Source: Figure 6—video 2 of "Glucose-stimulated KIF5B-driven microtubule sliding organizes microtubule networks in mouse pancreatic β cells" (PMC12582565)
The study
The authors ask how the microtubule network of mouse pancreatic β cells is organised, testing whether the motor kinesin-1 (KIF5B) moves existing microtubules and whether glucose affects this. They use the mouse insulinoma line MIN6 and mouse islets.

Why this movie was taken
It compares live MIN6 cells in low glucose (2.8 mM, left) and after switching to high glucose (20 mM, right). Cells express a rigor-mutant kinesin-1 motor domain (SunTag-KIF-rigor) that binds microtubules irreversibly and recruits many dye-labelled Halo-tagged antibody fragments, so dark puncta are fixed marks on microtubules. The antibody fragment carries a nuclear localisation signal, to reduce background from unbound dye. Single-plane spinning disk confocal, inverted greyscale; each video frame is a sliding maximum projection of 15 time frames. Printed clock 0.0 to 35.0 s, 176 frames (about 0.2 s apart). Scale bar 5 µm. The caption mentions insets with highlighted (top) and tracked (bottom) puncta; the frames checked show only two cell overviews side by side, so that part is unsure.

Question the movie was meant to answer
How do the marks on microtubules behave over time in each glucose condition, and does their behaviour differ between the two?

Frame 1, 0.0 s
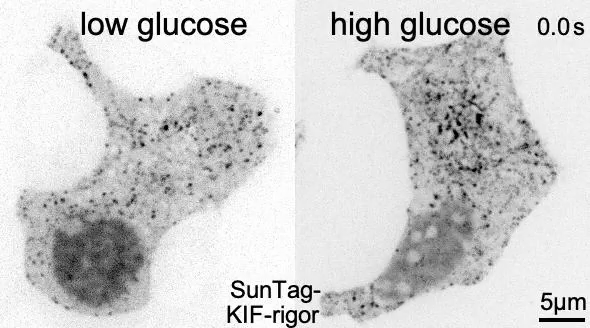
The β cell packs its cytoplasm with a dense, largely non-radial microtubule mesh, which in earlier work both carries insulin granules and holds them back from the membrane. Kinesin-1 normally walks along these tracks with cargo, but because it also has a second microtubule-binding site in its tail, it can slide one microtubule along another. The rigor motor head cannot walk, so each SunTag punctum is a fixed mark on the lattice: if a mark travels, its microtubule has probably moved. The experiment asks whether glucose, the cell's secretion signal, changes that movement.

Both MIN6 cells carry many marks throughout the cytoplasm and into their processes, while unbound antibody collects in the nucleus through its localisation signal, sparing pale, probably nucleolar, areas in the high-glucose cell. In low glucose the marks are mostly separate, compact dots, as expected if the microtubules hold nearly still. In high glucose many marks in the central cytoplasm are short streaks, and others line up in rows toward the cell edge. Since each image merges about 3 s, streaks could be marks already moving, but neighbouring marks on one microtubule would look similar. One frame cannot separate these, and the two cells may also differ in marker density.

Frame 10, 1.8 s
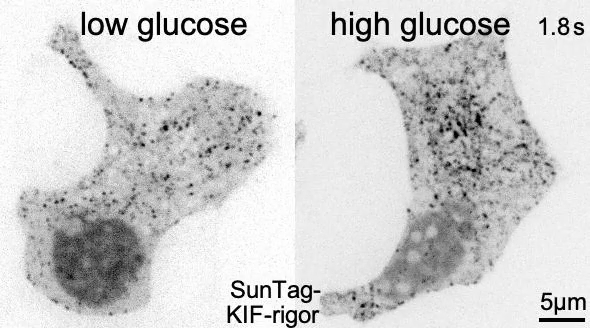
In high glucose some marked microtubules in the cell centre are already shifting within two seconds, while in low glucose the pattern of marks changes less. Low-glucose marks largely keep their places, including the strongest ones in the cell body and near the far tip, so the microtubules under them have hardly moved. In the high-glucose cell the branched group of streaks beside the pale area resolves into dots, and the streaks in the middle of the cluster change shape. The thick bar on the side facing the pointed corner keeps its size, so movement is selective from the start. Because successive images share part of their 3 s window, a fixed row of marks should persist, whereas the trail of a moving mark fades as older frames drop out. This favours motion for some streaks, probably microtubules being slid by kinesin-1, though marks leaving the focal plane would also disappear. A short row nearer the nucleus and several marks at the cell edge also stay put, perhaps on anchored or crosslinked microtubules.

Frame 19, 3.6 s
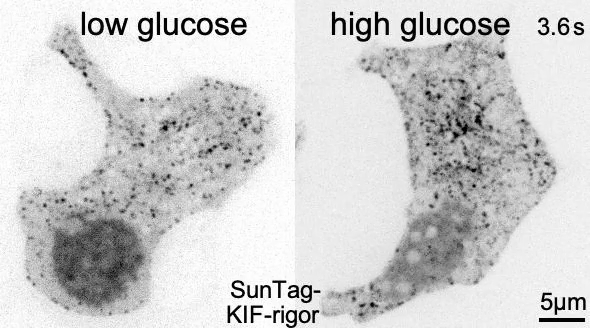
In high glucose, one marked row loses its line while others hold and one lengthens. The dark row leading toward the pointed corner fades steadily from about 2 s and is mostly scattered dots by 3.6 s. Its microtubule either moved or left the focal plane. The short row nearer the nucleus stays in place, consistent with an anchored microtubule. The central streaks draw into a more compact cluster with faint linear traces extending toward the corner. The curved row around the pale area persists, but its outermost mark creeps away from the cluster toward the cell edge, as expected if that microtubule is being pushed along its own axis, perhaps by kinesin-1.

In low glucose the lattice is nearly still over this interval. The strong mark in the cell body and the one at the far tip both stay, as do most marks in the process and around the nucleus. Marks this steady show that the rigor motor stays bound and that the filaments under it are held in place.

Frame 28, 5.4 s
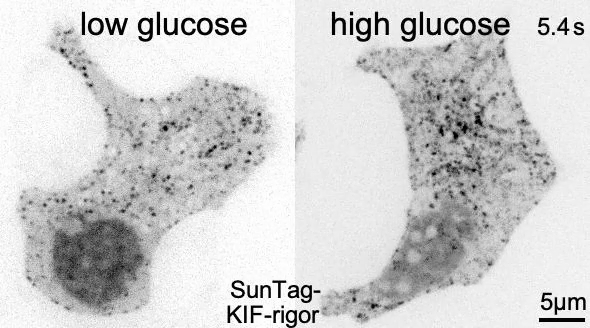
In high glucose the microtubule network keeps shifting, but unevenly. The central cluster separates into a few dark clumps by about 4.8-5.4 s. On its nuclear side a short thin trace lengthens toward the nucleus, its tip advancing roughly half a micrometre between 4.0 and 5.4 s. A tip that advances step by step is what a mark carried along its microtubule's axis would leave, so this is better evidence for sliding, probably by kinesin-1, than a line that appears all at once. Faint lines of marks also run from the cluster toward the pointed corner. The row curving around the pale area keeps its inner marks while its outer end continues toward the cell edge. The short row near the nucleus persists as a beaded arc, so this part of the network is retained.

In low glucose one local rearrangement does occur: in the far lobe, separate marks that had lined up close together merge from about 4.2 s into a short oblique streak. One microtubule there may be shifting, or its neighbouring marks drawing together. The strong mark in the cell body, the tip mark and most marks along the process keep their places.

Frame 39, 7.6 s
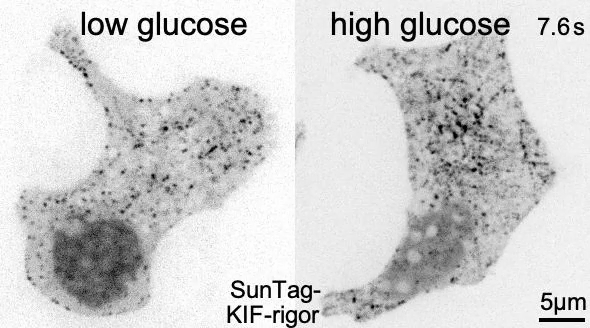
In high glucose the trace on the cluster's nuclear side completes its run. Its tip reaches the marks about 1.5 µm nearer the nucleus by 6.0 s, at roughly 0.4 µm/s. The trace then curves into a loop by about 7.2 s and is largely gone by 7.6 s. The steady advance followed by a bend fits a marked microtubule pushed along its axis and buckling, probably by kinesin-1. Microtubules carrying rigor-kinesin marks slide at about 0.7 µm/s in U2OS cells (PMC9998657), so the speed is plausible. Near the pointed corner, a row of marks along the cell edge becomes distinct by about 6.4-6.8 s with short side strokes, perhaps a microtubule bending in or entering the focal plane. The curved row around the pale area loses its lower side, while its upper side draws out into a straighter diagonal row toward the edge as its outer mark moves outward.

In low glucose the strong mark in the cell body, the oblique streak in the far lobe and the marks along the process stay put. Most of the lattice is still stationary.

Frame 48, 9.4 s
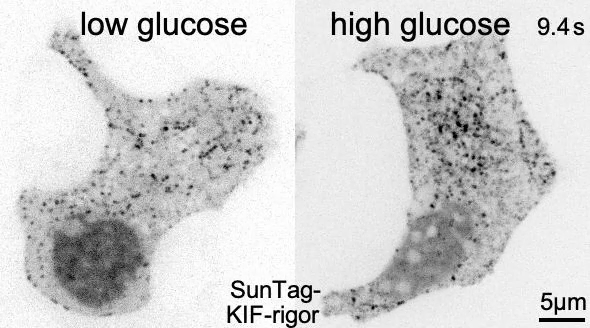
In high glucose the central microtubules keep shifting while two peripheral rows settle. The cluster's thick streaks gradually split into rounder dots, as expected if marks travelled and then paused, probably on microtubules slid by kinesin-1. The beaded row from the cluster to the cell edge and the row near the pointed corner both hold their shape. The spacing of those beads suggests several marks on one microtubule rather than one moving mark. Within them, single marks still creep: the outer mark of the diagonal row continues toward the edge, and one in the corner row edges away from the corner at about 0.1 µm/s. Slow creep like this could be weak sliding or drift of a bending filament.

In low glucose the oblique streak in the far lobe lengthens from about 7.6 s and resolves into a beaded line by 9.4 s, with a faint angular trace beside it, perhaps a bent microtubule. This is a real local rearrangement in the low-glucose cell. The strong mark in the cell body and most others stay put.

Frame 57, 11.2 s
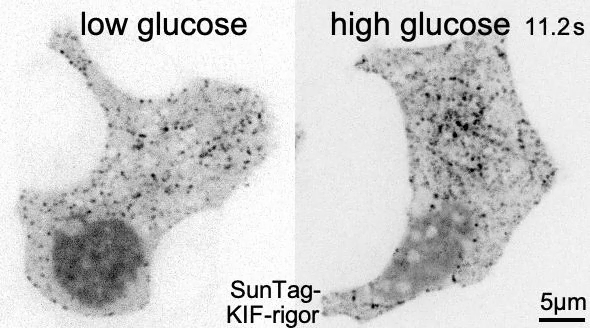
In high glucose the microtubules on the nuclear side of the central cluster rearrange again, while in low glucose most of the lattice holds its place. Between about 10.0 and 10.8 s, the separate dots on the nuclear side of the high-glucose cluster are joined by fine oblique lines, and others run from the cluster toward the pointed corner. By 11.2 s this region is streakier. New lines among dots could be marks carried along their microtubules' axes, probably by kinesin-1 sliding. Their parts appear in no clear order from one end, however, so filaments entering the focal plane are at least as likely. The darkest clump in the cluster persists, so movement remains selective.

The beaded rows beside the pale area and near the pointed corner keep their places throughout.

In low glucose the faint angular trace in the far lobe disappears, but the beaded line beside it stays, as do the strong mark in the cell body and most marks around the nucleus and along the process. That change is local, perhaps one microtubule shifting or leaving focus.

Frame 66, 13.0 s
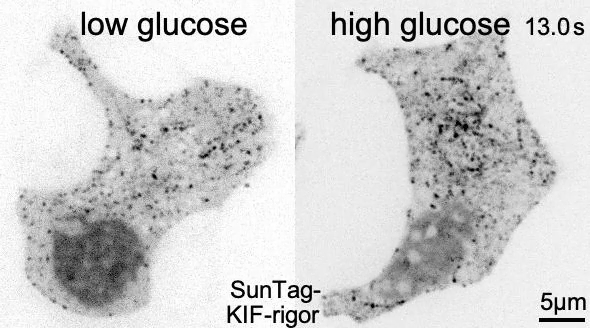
In high glucose, some central microtubules keep shifting while others hold their place, and in low glucose the lattice is mostly still with one new alignment. The oblique streaks on the nuclear side of the high-glucose cluster give way to separate dots and a curved row from about 12.0 s. The lines running from the cluster toward the pointed corner weaken by 13.0 s, leaving a faint band. Such traces might be marks that travelled briefly on microtubules slid by kinesin-1, but no tip is seen advancing along them, so filaments passing through focus remain as likely.

The darkest clump persists, and a beaded row on the cluster's far side from the nucleus stays in place and becomes more distinct, so several marks probably share one nearly stationary microtubule. The row along the edge near the pointed corner also holds.

In low glucose, the beaded line in the far lobe, the strong mark in the cell body and most marks around the nucleus remain. Between the lobe's centre and its tip, scattered marks draw into a second row by about 12-13 s, as if they now lay along one straightened microtubule.

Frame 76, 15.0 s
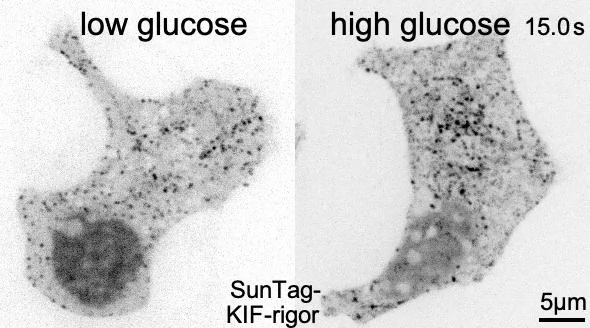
In high glucose the central microtubules make another partial rearrangement, while in low glucose the lattice stays almost still. Between about 13.4 and 14.0 s the high-glucose cluster draws together and faint lines still fan from it toward the pointed corner; by 15.0 s it has opened into separate dots again. On its nuclear side, a short thick bar is clear from about 13.6 s and is still there at the end, partly beaded. It lies where a short row of marks sat near the nucleus from the start, so it probably marks a persistent microtubule on which marks are drawn closer or come into sharper focus, rather than a new travelling mark.

Other microtubules hold: the row on the cluster's far side from the nucleus and the beaded row near the pointed corner both keep their places through 15.0 s.

In low glucose the far lobe's two lines of marks, the strong mark in the cell body and most marks around the nucleus remain, so marks can stay bound and in place well beyond the 3 s projection. This supports a largely held lattice there.

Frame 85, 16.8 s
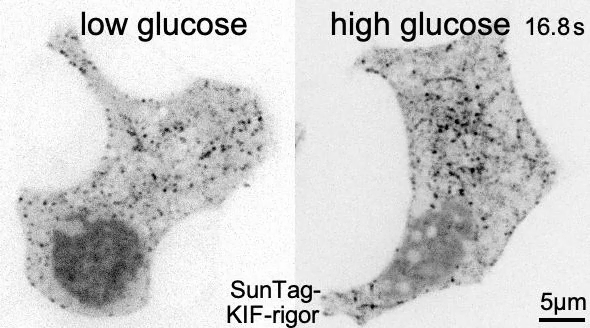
In high glucose, microtubules on the nuclear side of the central cluster rearrange again, while the cluster's darkest marks stay put. The short thick bar there shrinks from about 15.6 s into a compact spot with separate dots beside it. A curved beaded line forms between it and the nucleus by about 16.0 s, then straightens into a shorter oblique one by 16.8 s. Its beads appear at nearly the same time rather than one after another, so several marks on one microtubule that bent or swung into focus is a better reading than a single mark carried along it. The diagonal row from the cluster toward the cell edge is distinct again; its inner marks have kept their places, so they probably sit on a held microtubule.

The arc on the cluster's far side from the nucleus looks smoother and more continuous, and the row near the pointed corner still holds.

In low glucose the middle of the far lobe's beaded line thins late and a compact mark in the cell body is drawn out into a short oblique streak, but most other marks hold. That lattice is mostly still, with local exceptions.

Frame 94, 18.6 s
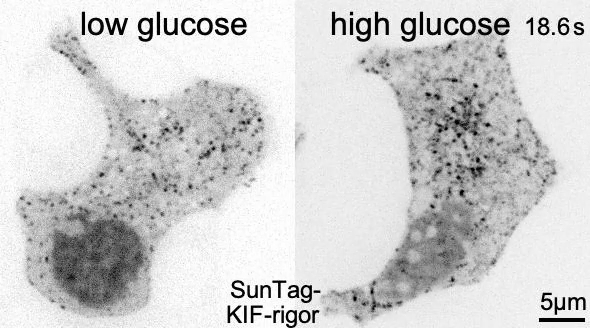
In high glucose, rearrangement continues near the nucleus and in the central cluster and now reaches the edge near the pointed corner. The oblique line between the cluster and the nucleus is still visible at 17.4 s and gone by about 18.0 s, leaving mostly separate dots. Its beads lasted a few seconds at fixed spots, so a filament that bent away or left focus explains its loss better than a travelling mark. The row along the edge near the pointed corner, in place for more than ten seconds, breaks up between about 17.8 and 18.6 s, so even a long-held microtubule can be released or move out of the plane. From about 18.0 s the cluster tightens and short streaks crowd its centre, as if marked microtubules were shifting past one another there, perhaps through kinesin-1.

The diagonal row toward the cell edge keeps its inner marks, and the arc on the far side from the nucleus shortens.

In low glucose the strong mark in the cell body, steady until now, begins to weaken, which could be loss of dye or a filament leaving focus as easily as sliding. The far lobe's beaded line and most marks around the nucleus and along the process remain.

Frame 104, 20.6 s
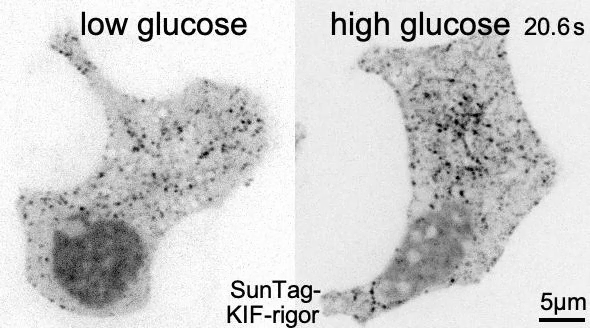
In high glucose, a marked microtubule appears to bridge the central cluster and the nuclear side, while several rows around it hold. By 18.6 s short stretches of marks already lie at both ends of this gap; from about 19.6 s the spaces between them fill, giving a curved line roughly 3 µm long that is clear at 20.6 s. The missing parts appear together within about half a second, with no tip advancing across the gap. That is best explained by several marks along one curved microtubule coming into focus, and it gives no speed for sliding. The group of marks nearer the nucleus has meanwhile spread into a beaded row.

The arc on the cluster's far side from the nucleus persists and gains a faint extension, and the diagonal row toward the cell edge is clear. Near the pointed corner, a new short row lies further toward the cell's interior than the edge row that broke up.

In low glucose, the strong mark in the cell body has dimmed, but marks in the far lobe and around the nucleus largely keep their places, so that lattice remains mostly still.

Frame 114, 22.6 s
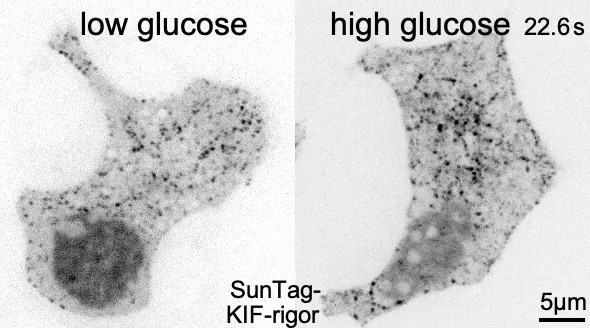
In high glucose, one mark inside the central cluster makes a clear run: it moves about 0.8 µm in roughly 2 s, away from the pale area and into the cluster, then stops and stays. A start-and-stop move along a line at about 0.4 µm/s fits a microtubule slid by kinesin-1 in a short burst, though marks are crowded there and two could be confused. The line between the cluster and the nuclear side loses its middle by 22.0-22.6 s, but the marks at its cluster end remain. The loss is not ordered from one end, so a filament tilting out of focus explains it better than a mark crossing the gap.

A curved line reaches toward the pointed corner from about 21.2 s and is fragmented by 22.6 s, leaving a dark streak on it and another along the nearby edge. A compact dark spot beside the cluster becomes prominent and stays. The diagonal row toward the edge and the short bar on the cluster's far side persist, so movement remains selective.

In low glucose, the far lobe's beaded line and most other marks hold, so its lattice stays nearly still.

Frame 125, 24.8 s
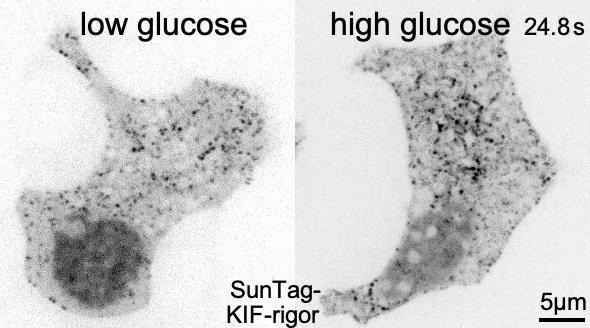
In high glucose, sliding is now most convincing at the margins of the central region. On the side away from the nucleus, near the concave cell edge, a strong mark creeps about 0.6 µm toward that edge between about 22.4 and 24.8 s. Near the pointed corner, the dark streak shifts a similar distance toward the corner. Both moves follow the line of the neighbouring marks, as expected if microtubules are slid along their axes, probably by kinesin-1. The short streak at the cluster end of the earlier bridging line is still there at 24.8 s, so it is several marks on a held microtubule. On the nuclear side the short bar is distinct again by about 23.6 s and stays. By 24.8 s, marks on the cluster's edge-facing side align into a curved row, as if a marked microtubule had bent there or entered focus.

The bar on the cluster's far side bends into a hook and shortens. The dark spot beside the cluster and the diagonal row toward the edge persist.

In low glucose, the far lobe's beaded line and most other marks hold, so that lattice remains nearly still.

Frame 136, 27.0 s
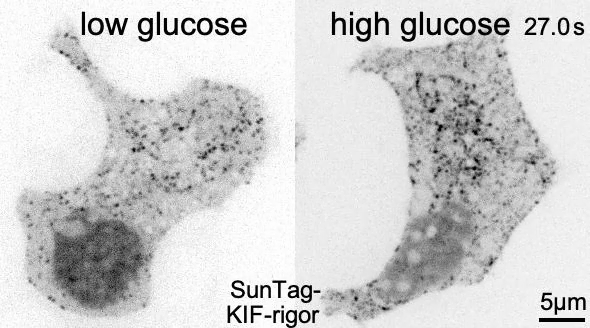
In high glucose, microtubule movement is now most evident on the cluster's side away from the nucleus. The hook there gives way by about 25.6 s to a thin, smooth arc, roughly 3 µm long and still there at 27.0 s. It lies where a beaded row has been seen for many seconds, so it probably marks that same filament straightening or coming back into focus. Beside it, a short thick bar builds up from about 25.2 s and by 27.0 s extends into a curved beaded line. Within this line a mark starts to move away from the bar and along the curve, and this ordered displacement is better evidence for a microtubule slid by kinesin-1 than the smooth arc is.

The curved row on the cluster's edge-facing side loosens by 25.6 s. The dark spot beside the cluster stays, and so does the nuclear-side bar, so parts of the network are firmly held next to parts that move.

In low glucose, the far lobe's beaded line loosens into separate dots late, but most other marks keep their places.

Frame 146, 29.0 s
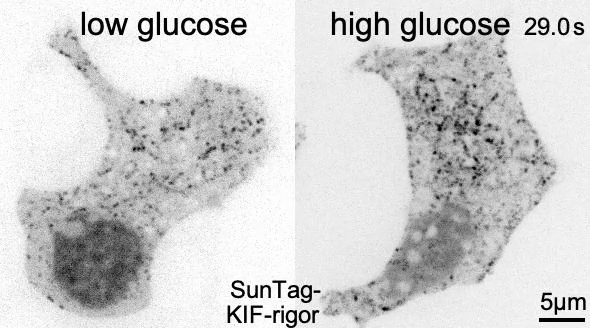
In high glucose, microtubules keep shifting in short, local bouts around the central cluster. On the cluster's side away from the nucleus, a mark slides about 0.6 µm in 2 s away from the cluster, while the mark in the curved line beside it continues along its path, about 1.2 µm in all over 3 s. These speeds of 0.3-0.4 µm/s, along the marked lines themselves, fit microtubules slid by kinesin-1. The smooth arc shortens from about 28.0 s, and the curved beaded line opens into two roughly parallel rows by 28.4 s, as if two marked filaments had separated or a second had entered focus.

On the cluster's edge-facing side, the inner part of the diagonal row shows as a clear oblique streak. A trace running from the dark spot beside the cluster toward the nucleus shortens from 28.4 s, while the spot itself stays. A line aimed at the pointed corner weakens by 29.0 s, and the nuclear-side bar thins although its strongest mark remains.

In low glucose, a fine oblique line about 4 µm long appears in the cell body at 28.2-29.0 s, so brief traces occur there too. Most marks in the far lobe and around the nucleus keep their places.

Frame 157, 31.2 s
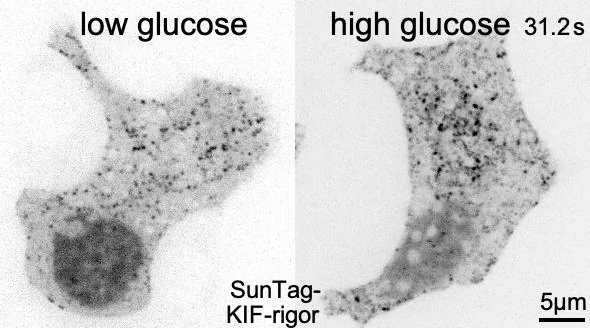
In high glucose, change now shows best between the central cluster and the pointed corner. A faint, slightly curved trace several micrometres long appears there by 30.8 s and is still present, though less even, at 31.2 s. A single mark covering that length within the 3 s projection would have to exceed about 1 µm/s, and no tip is seen advancing, so several weak marks on a filament entering focus are the likelier reading, with kinesin-1 sliding possible.

On the cluster's side away from the nucleus, the two beaded rows gradually resolve into scattered dots. The oblique streak on its edge-facing side shortens from about 29.4 s to a small bar but remains in place, as this part of the diagonal row has for most of the movie. The dark spot beside the cluster and the cluster's darkest marks also persist, so movement is still selective.

In low glucose, the fine line in the cell body fades, while most marks in the far lobe and along the process keep their places, consistent with little sliding there.

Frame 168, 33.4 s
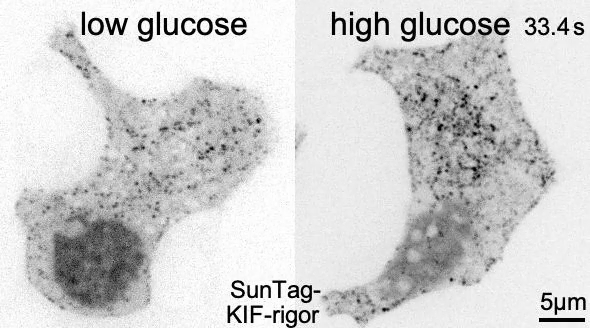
In high glucose, a few microtubules around the central cluster keep rearranging locally while the strongest rows hold. On the cluster's nuclear side, the short bar is clear from about 32.4 s and still there at 33.4 s, in the place it has occupied on and off since the start, so it most likely marks a held microtubule. On the side away from the nucleus, a short oblique streak appears by 32.4 s and remains, perhaps several marks on one paused microtubule. The thin trace toward the pointed corner has broken into scattered dots by then. The beaded row along the cluster's corner-facing side keeps its place.

New movement begins toward the concave cell edge, where short streaks appear at about 33.4 s. They could be marks starting to travel on a microtubule slid by kinesin-1, or a filament entering focus.

In low glucose, most marks around the nucleus and in the far lobe stay put, but the paired marks in the cell body weaken and the far-tip group reduces to a compact spot. That lattice is still mostly stationary, with local exceptions.

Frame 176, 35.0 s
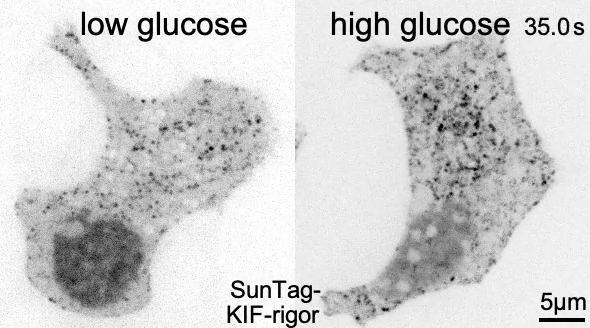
In high glucose, microtubules keep moving in short bouts to the end, against a background of marks that hardly move. Between the high-glucose cluster and the concave cell edge, an oblique line of marks becomes a hooked trace by about 34.0-34.4 s, then condenses into separate dots by 35.0 s. This fits marks carried along a bending microtubule and then stopping, probably through kinesin-1 sliding, though a filament crossing the focal plane would look similar. The short arc on the side away from the nucleus fades by about 34.2 s. The bar on the nuclear side, the dark spot beside the cluster and the inner diagonal row are all still in place.

In low glucose, the far lobe's group thins but its strongest dots stay, as do most other marks over these last seconds. Across 35 s the two cells share a slow turnover of marks and differ mainly in how often a mark makes a directed run, which is more frequent in high glucose. With one cell per condition this is suggestive of more sliding, not proof, and kinesin-1 depletion in the same glucose conditions would test it.

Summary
In β cells, a dense microtubule mesh carries insulin granules and also restrains them. Kinesin-1 can slide one microtubule along another, and rigor SunTag marks report such sliding because they cannot walk themselves. In both cells most marks barely moved over a few seconds: the median shift in 3 s was about 0.1 µm in low and in high glucose. Stillness was not permanent. After 20 s only about a quarter of marks in either cell were still within 0.2 µm of where they began, through creep, bending or loss from the focal plane. In low glucose the strongest marks held for many seconds, but the far lobe rearranged locally: an oblique streak formed by 4.6 s and became a beaded line by 9.4 s.

In high glucose a minority of marks made short directed runs at roughly 0.3-0.4 µm/s: toward the nucleus (4.0-6.0 s), within the cluster (about 20-22 s), and on the cluster's side away from the nucleus (22-29 s). Some slower marks crept at about 0.1 µm/s along rows near the edge. Beside them, the dense cluster, a bar near the nucleus and the inner diagonal row stayed for most or all of the 35 s. This fits selective, intermittent sliding, probably by kinesin-1.

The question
The movie answers partly. Marks in both conditions are mostly near-stationary dots, and the difference lies in the rare movers. Following marks one by one, shifts above 0.4 µm in 3 s made up about 2.0% of observations in high glucose and 0.6% in low; 17 of 269 marks followed for at least 3 s in high glucose ran more than 0.5 µm within 3 s, against 4 of 264 in low. The behaviour therefore differs in the direction of more microtubule movement in high glucose, but modestly. Several lines that appear suddenly, such as the one between cluster and nucleus at 19.6-22 s, show no advancing tip and are better read as rows of marks on one filament coming into focus. With one cell per condition and no kinesin-1 depletion here, the movie shows neither the size of the glucose effect nor its motor. Other movies of the study point the same way: measured identically, marks shifted this far in 11% of observations in a control cell and 1-4% in two KIF5B-depleted cells, and after photobleaching microtubules left the unbleached band in high but not in low glucose.

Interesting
1. High-glucose movement is patchy and comes in bouts, with moving marks beside rows that hold. Crosslinkers or uneven kinesin-1 activity might gate sliding. In β cells, kinesin-1 is heavily phosphorylated in low glucose and dephosphorylated in high glucose, and phosphorylation is linked to motor inhibition in other systems (PMC9305484), which could set how often bouts start. Confidence is moderate. Tracking marks with a second microtubule label, with and without KIF5B in each glucose condition, would test it.

2. The high-glucose cell keeps a dense group of marks away from the nucleus throughout. It could be a hub of microtubules near the Golgi, where most β-cell microtubules nucleate (PMC9305484), or a pool of stable microtubules, which a rigor kinesin-1 prefers in U2OS cells (PMC9998657). If the marks sample mainly stable microtubules, sliding of the dynamic ones would be missed. The cluster's persistence is clear, but its identity is a guess. Co-imaging Golgi and acetylated or detyrosinated tubulin would help.

3. Nuclear antibody is darker in the low-glucose cell. More unbound antibody might mean fewer rigor motors to bind it, but similar numbers of marks are detected in the two cytoplasms, and expression level or display scaling could explain the difference. Confidence is low. Imaging the same cell before and after glucose would remove this and the one-cell-per-condition problem.

